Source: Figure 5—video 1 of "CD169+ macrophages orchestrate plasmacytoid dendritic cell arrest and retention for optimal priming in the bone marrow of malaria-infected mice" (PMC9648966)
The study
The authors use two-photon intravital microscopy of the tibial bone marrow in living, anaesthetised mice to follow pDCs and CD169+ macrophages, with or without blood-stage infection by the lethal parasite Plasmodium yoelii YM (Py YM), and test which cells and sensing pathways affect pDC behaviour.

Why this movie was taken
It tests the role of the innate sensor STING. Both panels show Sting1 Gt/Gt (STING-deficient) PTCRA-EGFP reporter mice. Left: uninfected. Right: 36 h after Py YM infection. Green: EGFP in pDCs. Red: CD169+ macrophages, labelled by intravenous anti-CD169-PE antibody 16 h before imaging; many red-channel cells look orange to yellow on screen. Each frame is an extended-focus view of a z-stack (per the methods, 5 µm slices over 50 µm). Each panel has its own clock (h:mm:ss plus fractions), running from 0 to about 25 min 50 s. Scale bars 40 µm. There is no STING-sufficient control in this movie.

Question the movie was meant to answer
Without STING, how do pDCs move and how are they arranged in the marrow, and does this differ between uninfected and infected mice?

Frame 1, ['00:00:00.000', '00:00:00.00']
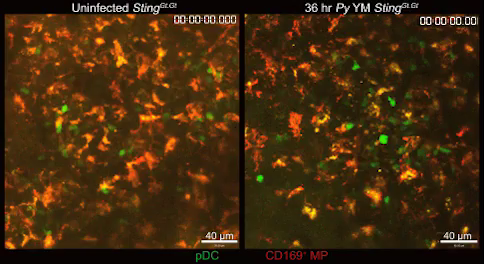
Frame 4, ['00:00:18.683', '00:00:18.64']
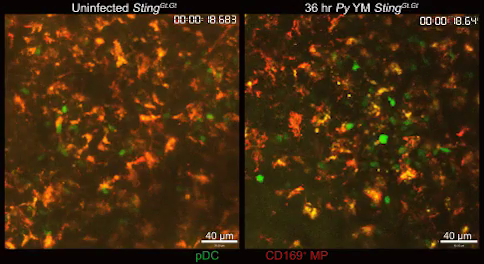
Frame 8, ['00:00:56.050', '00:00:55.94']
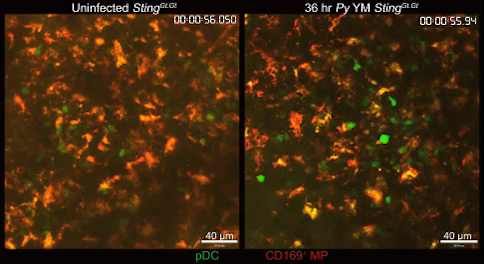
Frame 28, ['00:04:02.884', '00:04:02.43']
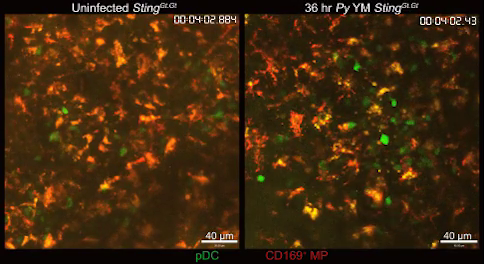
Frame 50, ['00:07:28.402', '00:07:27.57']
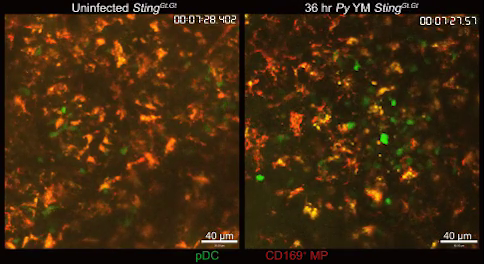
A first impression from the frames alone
A ring-shaped macrophage closes up while bright bodies move out toward a neighbouring macrophage. Seen: bright granules first surround a dark core. A chain of granules forms on one side by about frame 20, and two or more bodies stand apart by about frames 72-96. From about frame 129 these bodies lie in the gap before the next macrophage. Meanwhile the dark core is lost and the rest becomes a lobed clump. Nearby macrophages hold their places, so drift does not explain the separation. Inference: the core may be an engulfed unlabelled cell whose compartment collapses. The outgoing bodies may be shed macrophage fragments, cargo passed to a neighbour, or granules inside a separate unlabelled cell crawling away. Transfer of parasite-laden debris between macrophages would spread innate ligands without macrophages moving, and here it would occur without STING.

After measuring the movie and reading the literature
Bright specks creep between cells in infected marrow
Beside one macrophage in malaria-infected marrow, one of two small bright bodies crept about 11 µm in 25 minutes and stopped short of the next macrophage; similar bright bodies, probably autofluorescent, also moved in infected mice with working STING, including one after macrophage depletion.

Where the bodies come from and what they hold cannot be tested here: there are no single slices, death dye, parasite label or unlabelled infected mouse. What can be tested gives a smaller story than the first reader's.

Two yellow bodies do end up in the gap between a granular macrophage and its blocky neighbour. One of the two, A, moves about 11 µm in 25 min; B nets about 4 µm. Drift does not explain this. But B is already detached in frame 1 and moves inward before moving out, and A first resolves beside B. Emission during filming is not shown. Neither body reaches the blocky macrophage: A stalls about 7 px short from about frame 122. The ring opens and its granules coalesce, yet red core intensity relative to the ring is 0.51 at the start and 0.45 at the end, so a collapsing compartment is not demonstrated.

The yellow colour matters. The bodies' green-to-red ratio (0.8-1.1) is far from that of the orange macrophage (about 0.3). An author-response image labels yellow signal red-autofluorescence and reserves red for anti-CD169-PE, with and without macrophage depletion. The moving material is thus probably autofluorescent rather than CD169+ membrane, although enhanced contrast limits colour evidence.

Similar bodies move elsewhere. A second one appears in this field with no visible parent. One separates from an orange macrophage in infected WT marrow. In the depletion movie, one crosses to another yellow cell in the control panel and merges with it in projection, which favours transfer, though overlap in depth would look alike. One also separates in the macrophage-depleted panel, so abundant CD169+ macrophages are not needed, but depletion is incomplete. STING loss is not needed. Uninfected panels had moving spots too, so infection dependence is not established.

The best reading is slowly moving autofluorescent bodies: granules in unlabelled phagocytes, small cells or debris (about 65%). Uncorrelated steps of A and B count against one carrying cell. The paper reports heavy macrophage loss without need of STING and sessile macrophages, so debris is plausible; Figure 5 and its supplement, Figure 1 and the text passages read do not describe moving bodies. The nearest opened paper, PMC7614509, shows motile apoptotic fragments among stationary CD169-lineage macrophages in germinal centres. Only the marrow setting is left as new.

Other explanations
(a) Shed from this ring macrophage during filming, about 17%. For: A and B sit at its lower edge at f14-46, and in 1 infected WT event a body does separate from an orange macrophage. Against: B is detached at f1 and approaches before receding.
(b) Cargo handed to a neighbour. In this pair, about 3%: 0 of 2 bodies reaches the blocky macrophage. But 1 event elsewhere counts in favour of the general idea: in the -DT panel a yellow body beside a red rod crosses the gap and merges in projection with another yellow cell by f120 (tracker net 14.3 px). Overlap in depth, or a small cell joining another, would look the same.
(c) Depth change in the 50 µm projection, about 10%. Appearance and merging may be depth effects; A's lateral shift of about 11 µm is not.
(d) Drift, bleaching, laser damage, about 5%. Drift is excluded; yellow-pixel count is 424 at start and 361-463 later. Local damage is untested.
(e) Collapsing compartment around an engulfed cell: untestable; the red hollow remains measurable.

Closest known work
PMC7614509 (opened at passages), nearest: in germinal centres, CD169-lineage tingible body macrophages stay put while apoptotic B-cell fragments move subdiffusively and are captured. Same: sessile macrophages, slowly moving small bodies. Differs: lymph node, immunisation, identified fragments, capture shown. Left as new: only the setting (infected marrow) and bodies of unknown identity.
PMC3365896 (opened at passages): CD169+ macrophage blebs on lymphocytes; authors favour an origin in tissue preparation and did not see acquisition live.
PMC9648966 (source, opened): macrophage loss and autofluorescent yellow signal; no bodies followed.
PMC5085251 (opening only): same infection model, STING-licensed macrophages.
PMC9619110 (not opened): autofluorescent phagocytic skin macrophages; a lead only.

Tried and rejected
First two-body tracker collapsed onto one spot, replaced by joint assignment. First field-wide tracker missed A, so its counts were discarded; the gap-closing version recovers A (net 11.1 µm, f30-168). Tracks moving >6 µm: main infected 6/65; main uninfected 1/7 (3/31 at low threshold); Fig 3 video 2 WT 2/99, Tlr7 1/25; Fig 2 video 1 uninfected 1/51, infected 31/246, of which 15 are axis ticks, leaving 16/231. Fig 2 video 2, >6 px: -DT 11/361, of which 6 lie at the frame edge, leaving 5; +DT 6/176, of which 4 lie at the edge, leaving 2. Most hits were not inspected and may be false links. These fractions do not support dependence on infection or on macrophages. Rejected: drift, general brightening, rigid co-transport of A and B, delivery to the blocky macrophage.

